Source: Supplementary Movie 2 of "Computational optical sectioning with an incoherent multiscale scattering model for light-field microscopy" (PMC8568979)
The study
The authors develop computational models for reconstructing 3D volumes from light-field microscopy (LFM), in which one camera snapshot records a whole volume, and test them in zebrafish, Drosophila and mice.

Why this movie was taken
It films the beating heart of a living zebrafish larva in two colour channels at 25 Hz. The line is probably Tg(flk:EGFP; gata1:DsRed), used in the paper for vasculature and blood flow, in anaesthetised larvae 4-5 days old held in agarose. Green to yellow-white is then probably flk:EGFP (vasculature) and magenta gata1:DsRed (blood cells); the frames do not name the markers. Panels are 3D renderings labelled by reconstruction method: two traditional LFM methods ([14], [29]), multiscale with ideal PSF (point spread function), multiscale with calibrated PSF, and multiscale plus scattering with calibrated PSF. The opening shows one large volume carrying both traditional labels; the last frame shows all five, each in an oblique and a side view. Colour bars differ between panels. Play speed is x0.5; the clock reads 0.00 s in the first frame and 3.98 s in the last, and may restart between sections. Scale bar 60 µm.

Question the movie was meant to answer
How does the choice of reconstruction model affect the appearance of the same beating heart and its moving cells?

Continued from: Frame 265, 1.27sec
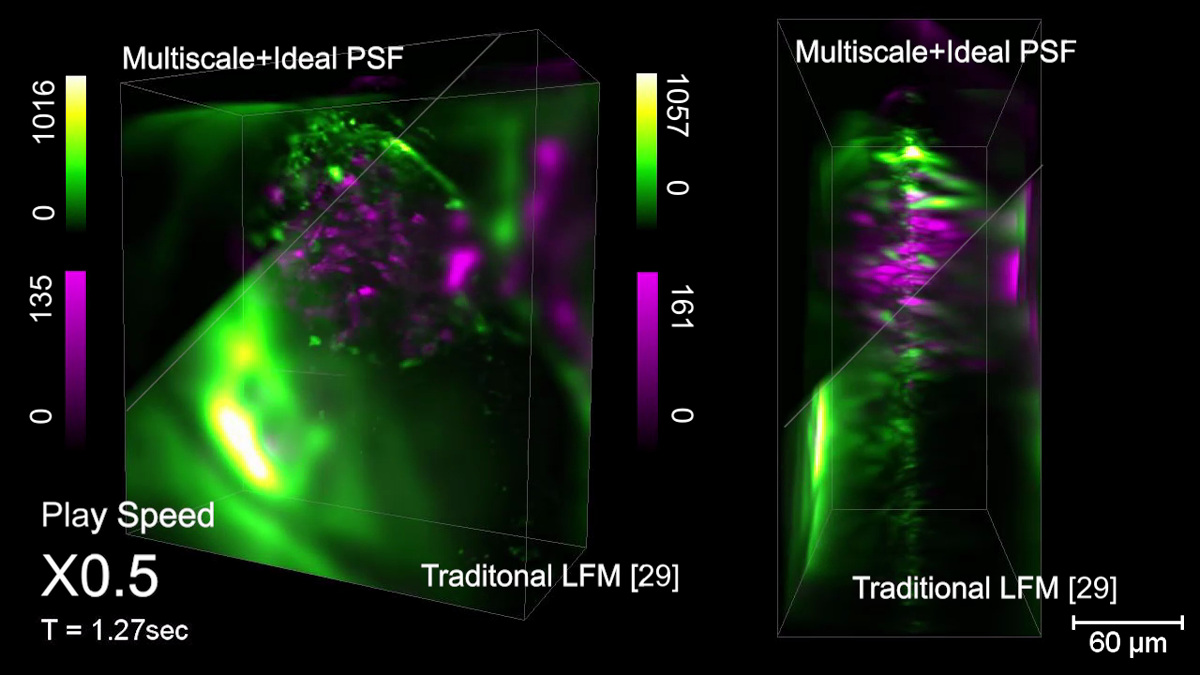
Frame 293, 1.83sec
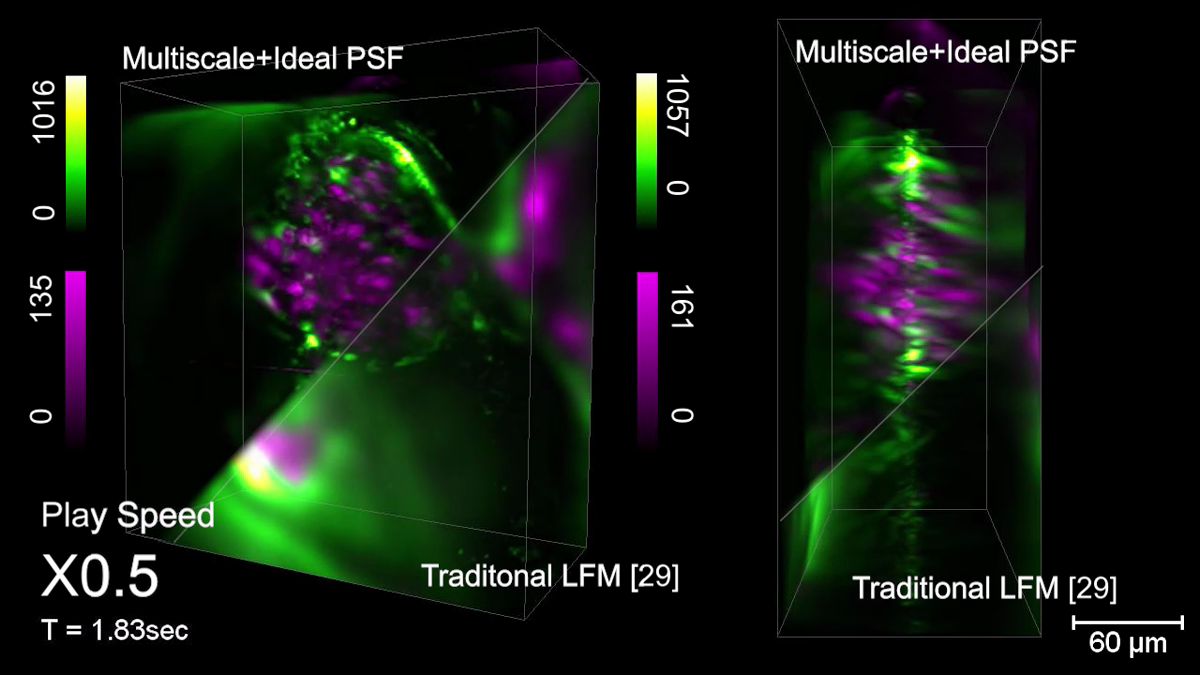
The ventricle begins to refill as the atrium starts to contract. At 1.27 s the ventricle holds almost no blood; by 1.35 s a DsRed pocket lies beside its still compact lining, while the atrium still looks full but its venous wall has just begun to bend inward. The pattern recurs, with a faint trace at 1.75–1.79 s and a larger pocket at 1.83 s, when that wall is clearly bent. The similar pocket I left open at 3.64 s is therefore more likely early refilling than leaving blood. The trace seen about one volume before the bend could be passive entry into a relaxing ventricle, but it is small and may be a remnant; most of the pocket appears once atrial contraction is under way.

Atrial contraction then does most of the filling. Between 1.35 and 1.43 s the atrium loses most of its blood, and DsRed specks spread through the ventricle, some trailing back toward the canal. The atrium refills more slowly, until about 1.67 s. By then the ring of shallow ventricular blood seen at 1.55 s has gone and a deep column remains, repeating the uneven emptying of earlier beats.

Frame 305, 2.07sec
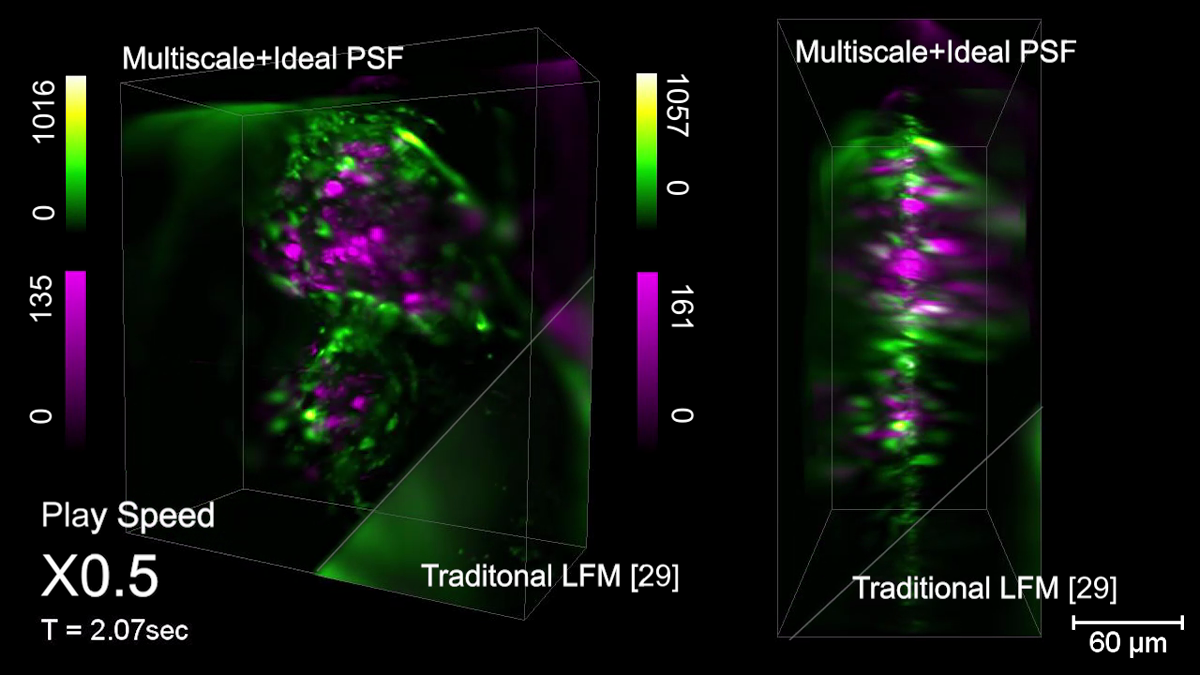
The heart completes one transfer of blood, and this time the order shows its direction. DsRed blood fills the atrium at 1.83 s; at 1.87 s it thins there as specks appear in the canal and ventricle. At 1.91 s blood spans both chambers, and by 1.95 s the atrium is collapsed and nearly blood-free above a full ventricle. This succession supports atrium-to-ventricle flow better than the single streak at 0.94 s could.

The canal then carries no visible blood while the atrium refills and the ventricle narrows, as expected of a shut valve. An EGFP-bright band across the ventricular inlet at 2.01 s may be valve-forming endocardium, though leaflets are unresolved.

Ventricular DsRed thins and withdraws inward by 2.07 s while the outer EGFP arc barely moves, so the intervening gap probably reflects thickening, partly trabeculated myocardium.

The atrium empties faster than it refills: over the beats of this recording its DsRed falls from 90 to 10% of the plateau in about 0.08 s and takes about 0.12 s to return, as expected of active squeezing against slower refilling.

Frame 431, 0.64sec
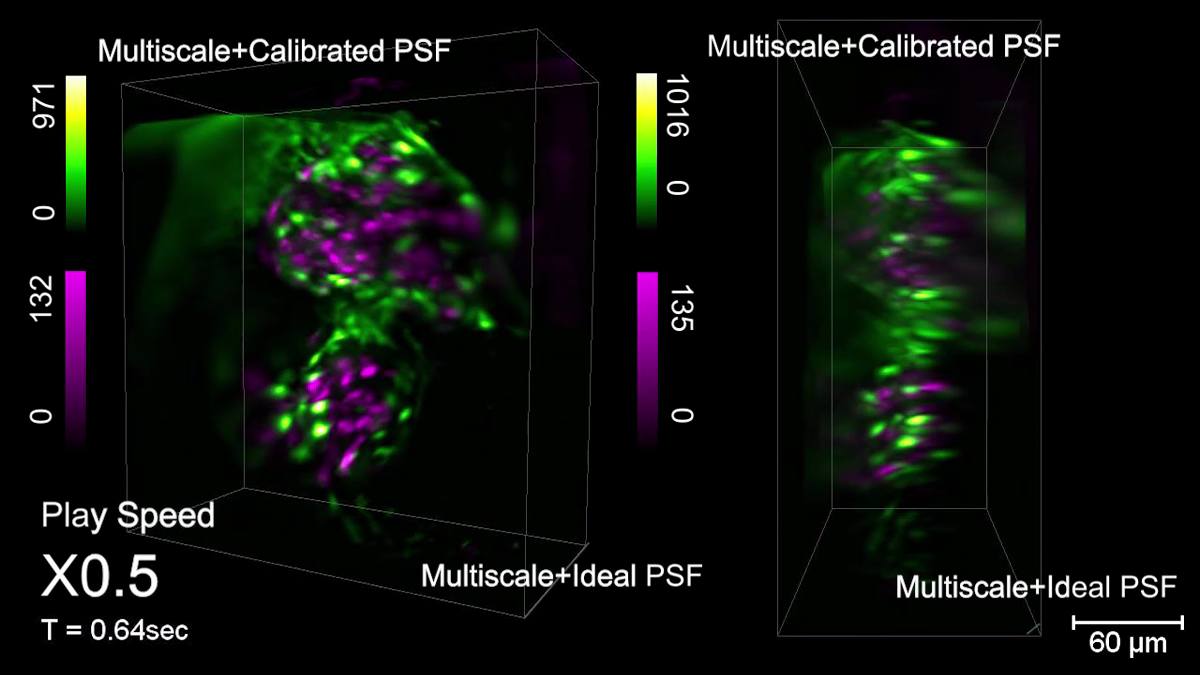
The heart beats on steadily, and because these samples fall just under one period apart, they step slowly backward through the cycle. At 3.76 s the atrium is collapsed above a full ventricle. At 3.36 and 2.91 s it has reopened with progressively more DsRed blood, and at 2.47 s it is fuller still. Even the 0.45 s step lands slightly earlier in the beat, which fits a period of about 0.46 s.

At 2.91 and 3.36 s the EGFP-bright band again caps a full ventricle while the atrium refills. This supports a valve that closes before the ventricle visibly empties. The collapsing atrial wall swings inward from two EGFP-positive points on its venous side that barely move, probably tissue anchors.

With the calibrated PSF at 0.64 s, the focal-plane streak is gone and many DsRed spots are roughly 6–9 µm across, consistent with single red cells. The rounded EGFP spots may be endocardial cell bodies.

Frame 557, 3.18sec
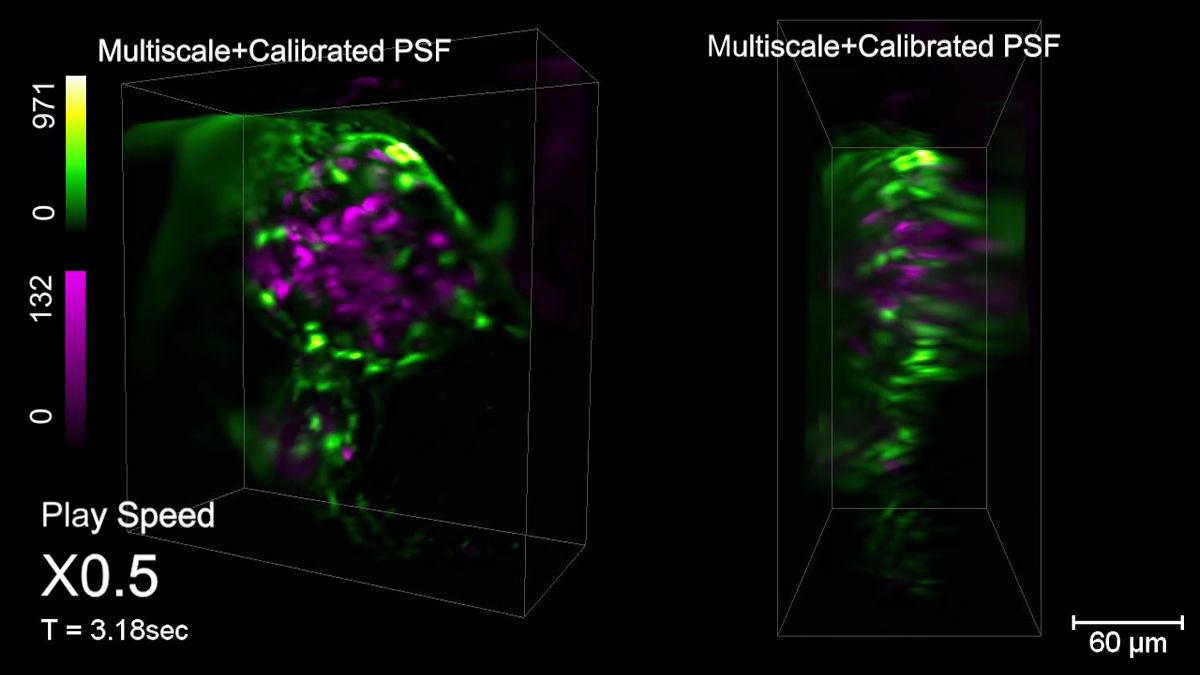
The atrium contracts as a wave that starts at its venous end and drives blood toward the ventricle. These samples again fall just short of a period, so the beat runs from the last frame back to the first. At 3.18 s the atrium is packed with DsRed cells, but its venous wall has already begun to bend inward and the small ventricle has a deep pocket, consistent with the start of refilling. At 2.77 and 2.33 s the venous corner has pinched into a narrow EGFP-positive neck without visible blood, while cells remain beside the canal and occupy the ventricle. At 1.89 s they form a column leading into it, and by 1.49 s the atrium is nearly blood-free. Aligned over the beats of this recording, the venous wall moves first, the atrial floor beside the canal about 0.04 s later and the wall opposite the inlet about 0.06 s later.

Zebrafish pacemaker cells are known to sit at this venous pole (PMC7914448); starting there would narrow the inlet and limit backflow. The points I called tissue anchors may be its rim.

At 1.49 s the neck has broadened, with faint DsRed near it, although the ideal-PSF overlay complicates comparison. By 1.09 s blood fills that corner again, so the inlet probably reopens as the atrium relaxes.

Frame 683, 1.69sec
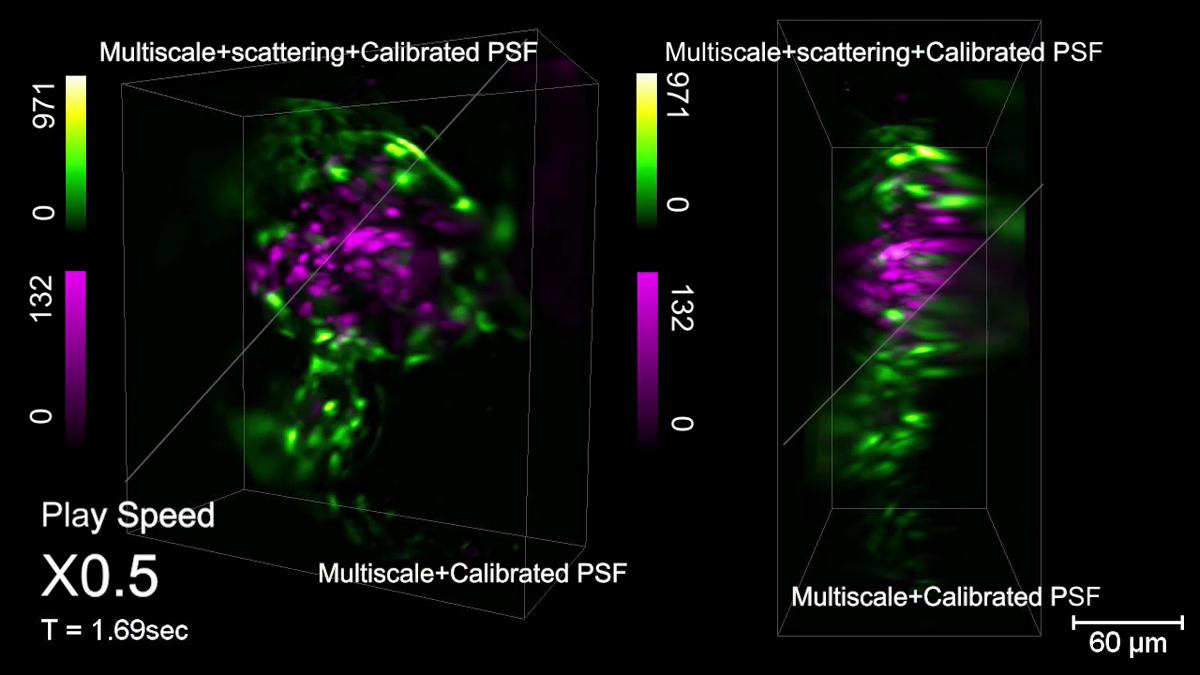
The ventricle passes from emptying to refilling as the atrium begins to contract; these samples again step backward through the beat, so biological order runs from 1.69 s to the replayed 0.00 s. At 1.69 and 1.25 s the atrium is packed with DsRed cells and the ventricle is nearly blood-free, and by 0.84 s its crowded endocardium has drawn in further. At 0.44 s a deep DsRed pocket appears as the atrium's venous wall, already displaced about 10 µm, bends inward; at 0.00 s that wall is drawn into a neck and many cells occupy the ventricle. As at 3.18 s, the pocket therefore comes with the first bending rather than well before it. In the scattering model ventricular DsRed stays within about 4% of its peak until then, so any passive filling is small and the venous-end-first atrial squeeze does nearly all the work.

That pocket survives the scattering model, so it is probably real ventricular blood. The diffuse EGFP haze beside the atrium, which does not pulse with the beat, largely disappears, so it was mostly scattered light, not tissue. The deep column I saw at 1.67 s is not evident at 1.69 s, so I probably overstated its persistence.

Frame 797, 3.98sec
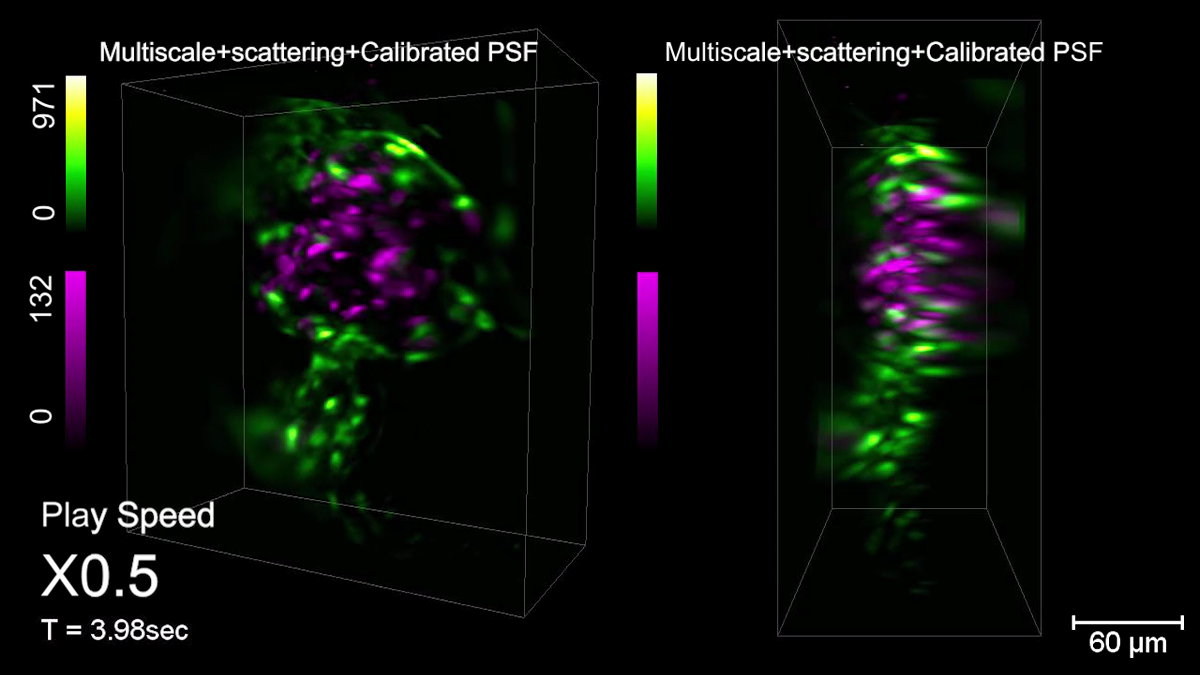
The heart closes with the same beat, and the scattering model links blood at the inlet to the atrium's cycle. These samples again step backward, so the beat runs from 3.98 s to 2.05 s. At 3.98 and 3.58 s the atrium fills while the ventricular lining shrinks almost free of blood. By 3.22 s the venous corner has drawn into a forked EGFP-positive neck and a deep ventricular pocket has formed. At 2.85 s the atrium is collapsed, a DsRed cell sits in the canal and cells crowd the ventricle; at 2.45 and 2.05 s the atrium reopens as ventricular cells decline.

DsRed lies beside the upper fixed point at 2.45, 2.05 and 3.98 s, during refilling, but not at 3.58 or 3.22 s. This supports the fixed points as the inlet's rim, with contraction narrowing it against backflow. Stretched DsRed streaks at 2.45 s may be inflowing cells blurred by speed.

A faint deep DsRed patch beside the ventricle at 3.98 s may be residual or ejected blood; the outflow tract stays unresolved.

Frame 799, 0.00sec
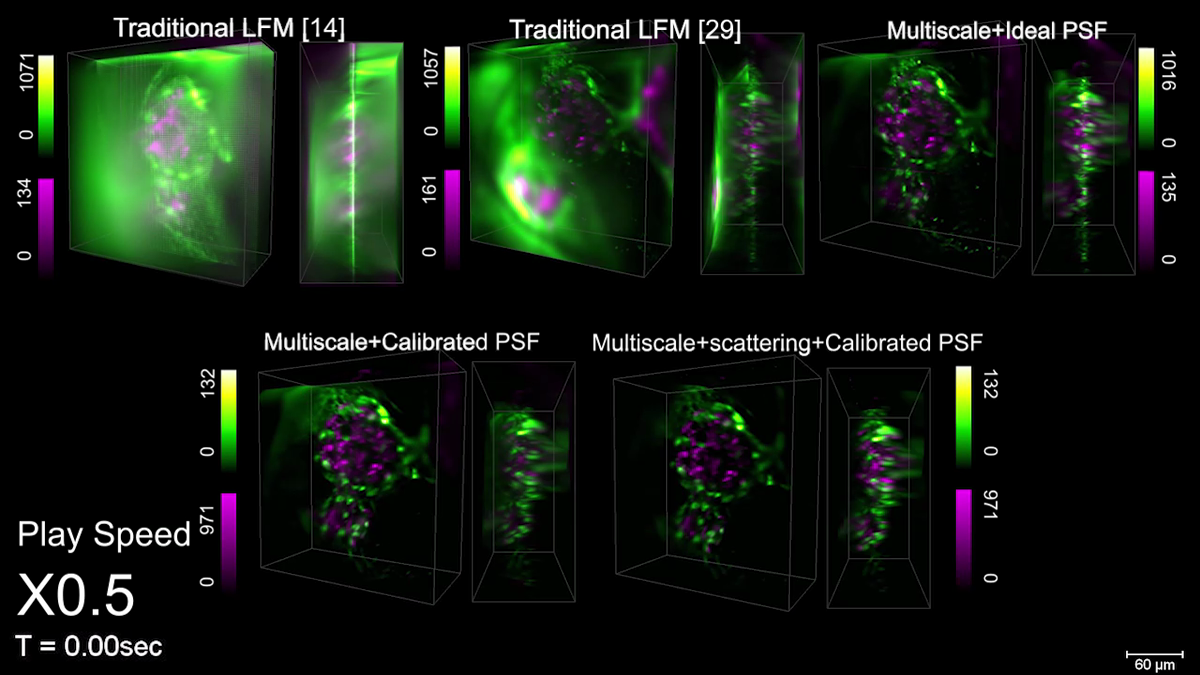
The clock restarts, so the heart returns to the instant that opened the movie: atrial systole. Here the atrium has lost nearly half of its DsRed signal but still holds most of the cells, its venous side is drawn into a forked EGFP-positive neck, and a smaller group of cells already occupies the ventricle. All five reconstructions show blood in both chambers, so this phase does not depend on the model.

How blood is apportioned does. Method [14] merges it into a few clumps, and [29] makes the deep ventricular pocket look dominant beside dim atrial blood. With calibrated PSF, with or without scattering, most resolved DsRed cells are in the atrium, as expected midway through its squeeze. The two calibrated models share colour scales, but the other scales differ and rule out comparing brightness.

The strong DsRed blobs that [29] places beyond the venous neck are faint or absent in the calibrated models. I probably leaned too heavily on their persistence as evidence of the inlet; they may be misplaced light from deeper venous blood. The neck and its cyclic narrowing remain better evidence.

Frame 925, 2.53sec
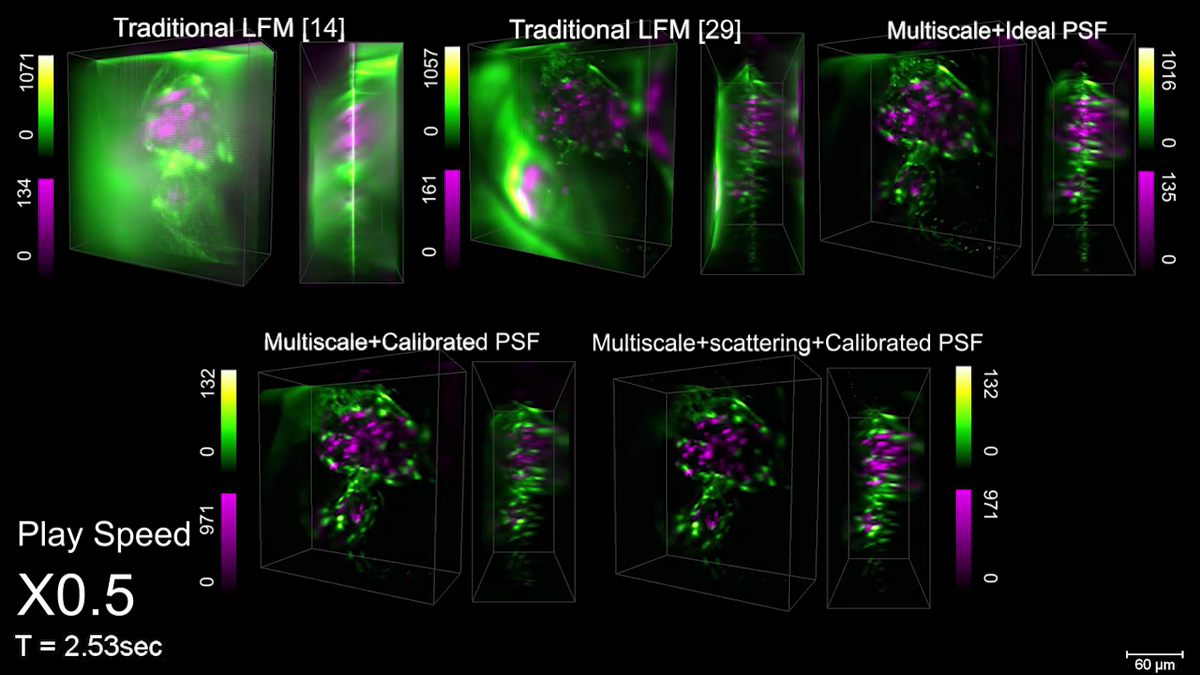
The ventricle squeezes out its blood, pauses nearly empty, then begins to refill as the atrium starts to contract. These samples again step backward through the beat, so biological order runs from 2.53 s to the replayed 0.00 s. At 2.53 s the atrium is already broad and full of DsRed cells, while a few cells remain in the ventricle's core, ringed by EGFP-positive endocardium. That core thins by 2.13 s and is almost gone at 1.69, 1.25 and 0.84 s; a pocket returns at 0.44 s, when the venous wall is already bending, and the neck is tight by 0.00 s. The nearly empty pause lasts about 0.15 s, a third of the beat.

The core at 2.53 s persists with scattering included, so ventricular emptying toward the centre is probably real, although the deep column I described at 1.67 s belongs earlier in systole.

Method [29]'s deep DsRed patch appears and vanishes in step with this blood, yet sits displaced toward the volume's edge: its timing is useful, its position is not. Its EGFP glare swells as the ventricle empties and almost vanishes when it is full, and a much dimmer deep EGFP patch also strengthens in the emptied ventricle in the calibrated models. Crowded or deepened ventricular lining probably drives it, but its brightness cannot be read as a measure of crowding.

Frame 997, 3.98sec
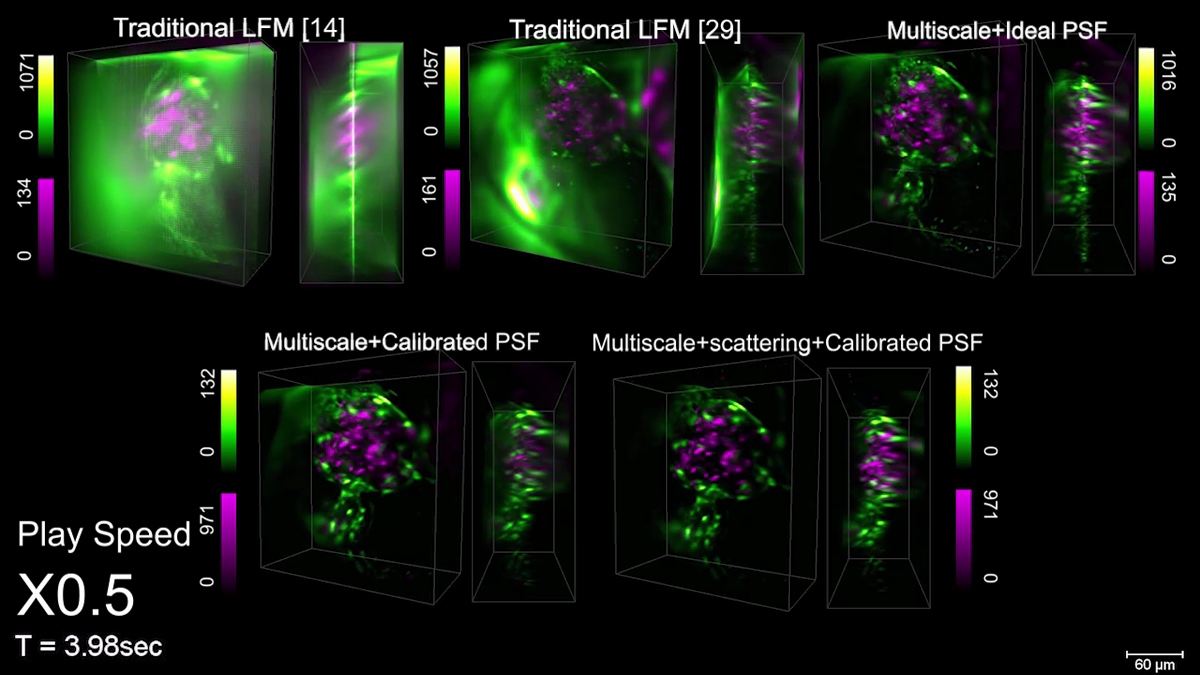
The heart ends the movie with blood crossing from atrium to ventricle and then leaving the ventricle, a cycle reassembled from several beats because alternate samples now step slightly forward through the beat. At 2.77 s the atrium has begun to contract and its endocardium is drawn in. At 3.26 s DsRed cells form a column through the canal into the ventricle, and at 3.74 s the atrium is nearly blood-free above a crowded ventricle. Half a beat away, the ventricular core present at 2.53 s is smaller at 3.02 s and essentially gone at 3.50 and 3.98 s, while the atrium stays packed. The last frame is therefore late ventricular systole.

Stepping forward at about 0.48 s but backward at about 0.44 s puts the period near 0.46 s, and successive beats across the recording differ by only about 0.01 s, less than one volume, so no irregular beat is seen.

All five models keep this rhythm, so contraction timing is robust. Placing individual cells in depth depends on the model: scattering mainly removes haze beside the atrium, leaving the same beat. The ejection route remains unresolved.

